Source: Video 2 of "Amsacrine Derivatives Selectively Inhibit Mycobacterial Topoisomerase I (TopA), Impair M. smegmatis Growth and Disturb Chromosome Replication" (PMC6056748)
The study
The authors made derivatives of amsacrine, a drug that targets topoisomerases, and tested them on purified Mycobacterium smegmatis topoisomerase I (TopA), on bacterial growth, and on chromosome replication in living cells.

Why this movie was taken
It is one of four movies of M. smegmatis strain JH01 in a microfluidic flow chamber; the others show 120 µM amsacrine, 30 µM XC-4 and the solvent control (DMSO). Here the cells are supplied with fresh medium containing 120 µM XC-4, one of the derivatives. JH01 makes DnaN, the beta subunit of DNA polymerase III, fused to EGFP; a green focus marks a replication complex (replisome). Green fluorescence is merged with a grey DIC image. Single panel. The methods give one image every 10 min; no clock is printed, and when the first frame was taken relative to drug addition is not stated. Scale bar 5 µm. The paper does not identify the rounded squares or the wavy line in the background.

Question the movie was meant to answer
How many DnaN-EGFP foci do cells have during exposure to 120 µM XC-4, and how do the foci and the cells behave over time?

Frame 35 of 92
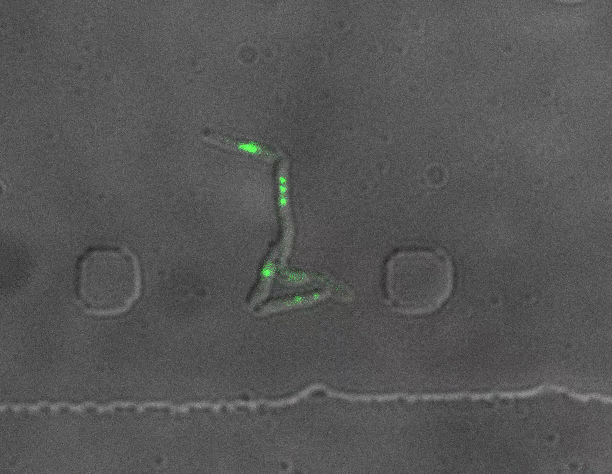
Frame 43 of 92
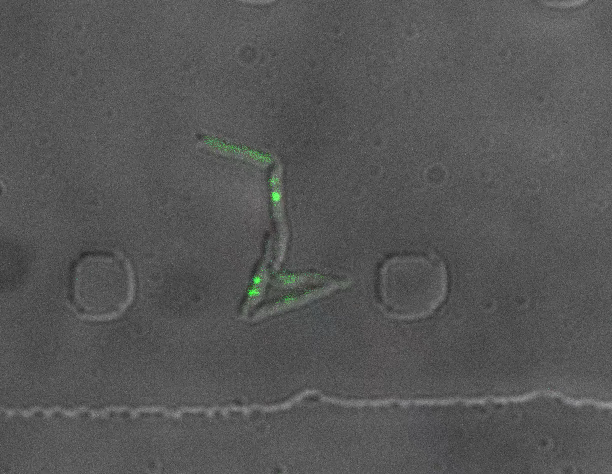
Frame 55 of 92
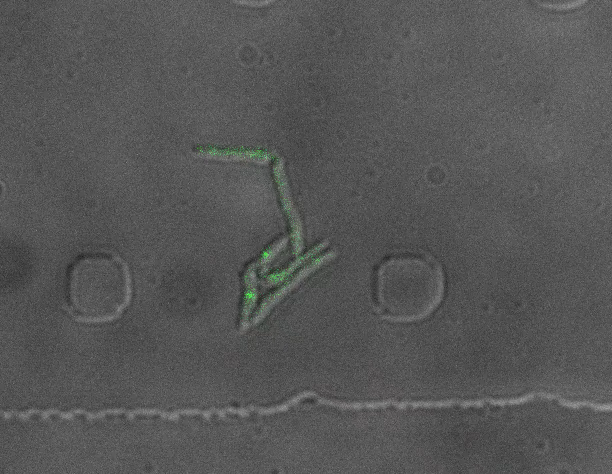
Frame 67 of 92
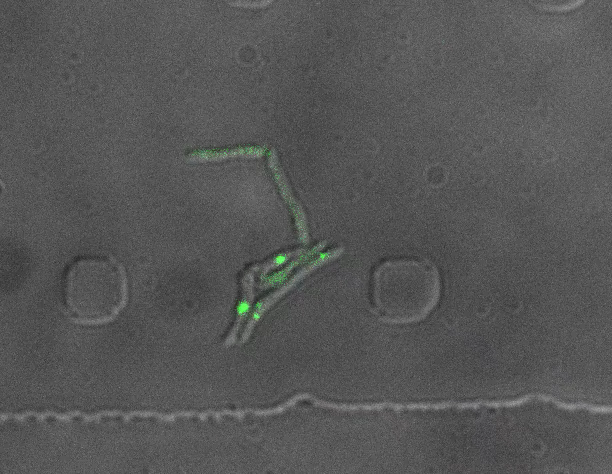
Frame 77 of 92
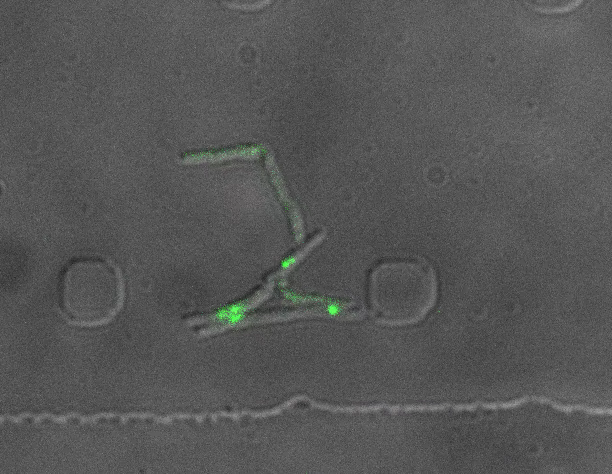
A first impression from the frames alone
Single replication clusters break into short rows of about three foci, more than two replisomes would give. Seen: the inner upper cell shows three foci in a row within about 1.5 µm at frames 32-37. The upper recent daughter's focus stretches into a beaded row by frame 81 and is gone by frame 84. At frame 86 two neighbouring rows of about three spots lie in the lower group, and the cluster at the other end of the V's outer daughter has also split into two or three. One round on one chromosome should give at most two replisome foci. Inference: the extra spots could be clamps left behind forks, overlapping rounds, or starts away from the origin. In E. coli lacking topoisomerase I, R-loops can prime origin-independent replication, so the last idea is testable here. The rows are brief and partly overlapping, and two chromosomes in one rod could account for some of them.

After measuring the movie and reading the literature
Replication spots form rows, drug or not
In drug-treated mycobacteria one replication spot can open into a short row of about three and close again; untreated control cells also make rows, more widely spaced in the two that were tracked, and extra spots are already reported and discussed by the source paper and by an earlier study.

What the third spot is cannot be tested here: the movie has DnaN only, with no polymerase or origin marker. I also did not segment cells, so I have no per-cell rate to compare with DMSO.

The rows are real. In the inner upper cell one focus at frames 27-28 becomes two at 29-30 and about three at 31-39, then two and, at 42, one. Three peaks are found in 8 of 9 frames by line profile and 9 of 9 by 2D count, over 1.0-1.5 µm. This is one cell. At frame 86 the lower group shows two rows of three and the far end of the V's outer daughter three spots, but rods touch there. The upper recent daughter has three peaks in 1 of 10 frames. Bright foci hit the display ceiling, so brightness says little.

Rows are not confined to drug. Two DMSO cells were tracked: one goes from two foci (9-10) to four (13), the other has three or more in 10 of 10 frames 27-36. This meets the reader's refutation condition in kind, not in frequency. Two measurements go the other way. Rows per cluster are 20/323 at 120 µM XC-4 against 12/687 in DMSO, with the same direction at all settings; rates are 11/378 at 30 µM and 14/422 with amsacrine. And the two tracked DMSO rows are looser, 1.7-3.5 µm. Two sister cells supply 14 of the 20 XC-4 rows, gains differ and each condition is one movie, so I treat a drug effect as a hint.

The idea is already in print. The source paper scores cells with more than two complexes, shows beaded rows, and proposes re-initiation outside oriC from R-loops, with repair as an alternative. At this dose it reports 4.6%, below DMSO's 5.1%. PMC5338351 saw more than two DnaN foci in untreated M. smegmatis, listed clamps, repair and re-initiation, and used the alpha subunit and ParB to show overlapping rounds. What remains is one tight row's time course.

My reading, at about 60%, is splitting and re-merging of forks and clamps, sometimes with an overlapping round, perhaps prolonged because replication takes 240 rather than 129 min (Figure S7). An R-loop start has no specific support here (about 7%). A polymerase marker and an origin label, scored per cell against DMSO, would decide.

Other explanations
Estimates overlap, because more than one can act in the same cell.
1. Re-initiation at oriC on one sister, about 30% for some rows. For: shown in untreated cells with alpha subunit and ParB (PMC5338351); TopA depletion gives 33% disturbed cycles against 15% (Figure S8). Against: there the re-initiating foci were often widely separated; the inner row is tight and closes to one focus.
2. Clamps left on DNA behind forks, about 30% for the third bead. For: in Caulobacter a second DnaN focus can be clamps that do not replicate DNA (PMC11043382). Against: inner-cell beads are often similar in height, though near the ceiling; one extra focus there, a row here. Untested.
3. DnaN at repair sites, about 10%. Named by the authors. Untested.
4. R-loop starts outside oriC, about 7%. For: proposed by the authors for raised foci; row excess at 120 µM XC-4. Against: DMSO rows; the authors' multi-focus class is not raised at this dose (4.6% against 5.1%). Untested.
5. Two chromosomes or two overlapping rods, about 15%, mainly frames 75-86. Overlap cannot explain the inner upper cell; chromosome number cannot be seen.
6. Noise or compression, under 3% for the inner cell: background 0, three peaks in 8 of 9 consecutive frames. Higher for peaks inside the saturated focus of its outer sister.

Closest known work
Nearest opened: PMC5338351 (passages). Same: more than two DnaN foci in untreated M. smegmatis, splitting and merging, and the same candidate reasons (lingering clamps, repair, re-initiation), with re-initiation tested by alpha subunit and ParB. Differs: no TopA inhibitor, emphasis on widely separated foci. Left as new: only the time course of one tight row in a 120 µM XC-4 cell, a detail.
PMC6056748 (source, opened): same strain, drug, multi-focus class and R-loop proposal.
PMC6761567 (opened, passages): 10 to 15% multifork cells without antibiotic. Differs: other drugs.
PMC11043382 (opened, passages): a DnaN focus in Caulobacter that does not replicate DNA. Differs: other species, one extra focus.
PMC6160223, PMC10187895 (search abstracts only): R-loop-linked unregulated replication in topA topB null E. coli. Differs: not rows of foci.
PMC4429107 (search abstract only): losing both RNase HI genes is lethal in M. smegmatis; bears on the proposed test.
PMC4337567: tried, not in the open collection.

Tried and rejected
Noise, repeated frames, compression: rejected for the inner cell. Rows as found only with drug: rejected by two tracked DMSO cells. Long duration as drug-specific: rejected, a DMSO row lasts 10 of 10 frames. Upper recent daughter as a sustained row: rejected, one frame. Excess at 120 µM XC-4: measured, same direction at all settings, but not accepted as a drug effect (one movie each, two sisters supply 14 of 20 rows, gains differ). The automated count misses the two rows at frame 86, merged as a blob (a check row list). First version of the count gave no output. Corrections to my first report: the excess comes mostly from two sister cells, not one, and the first DMSO row is three, three, then four beads, not four or five.

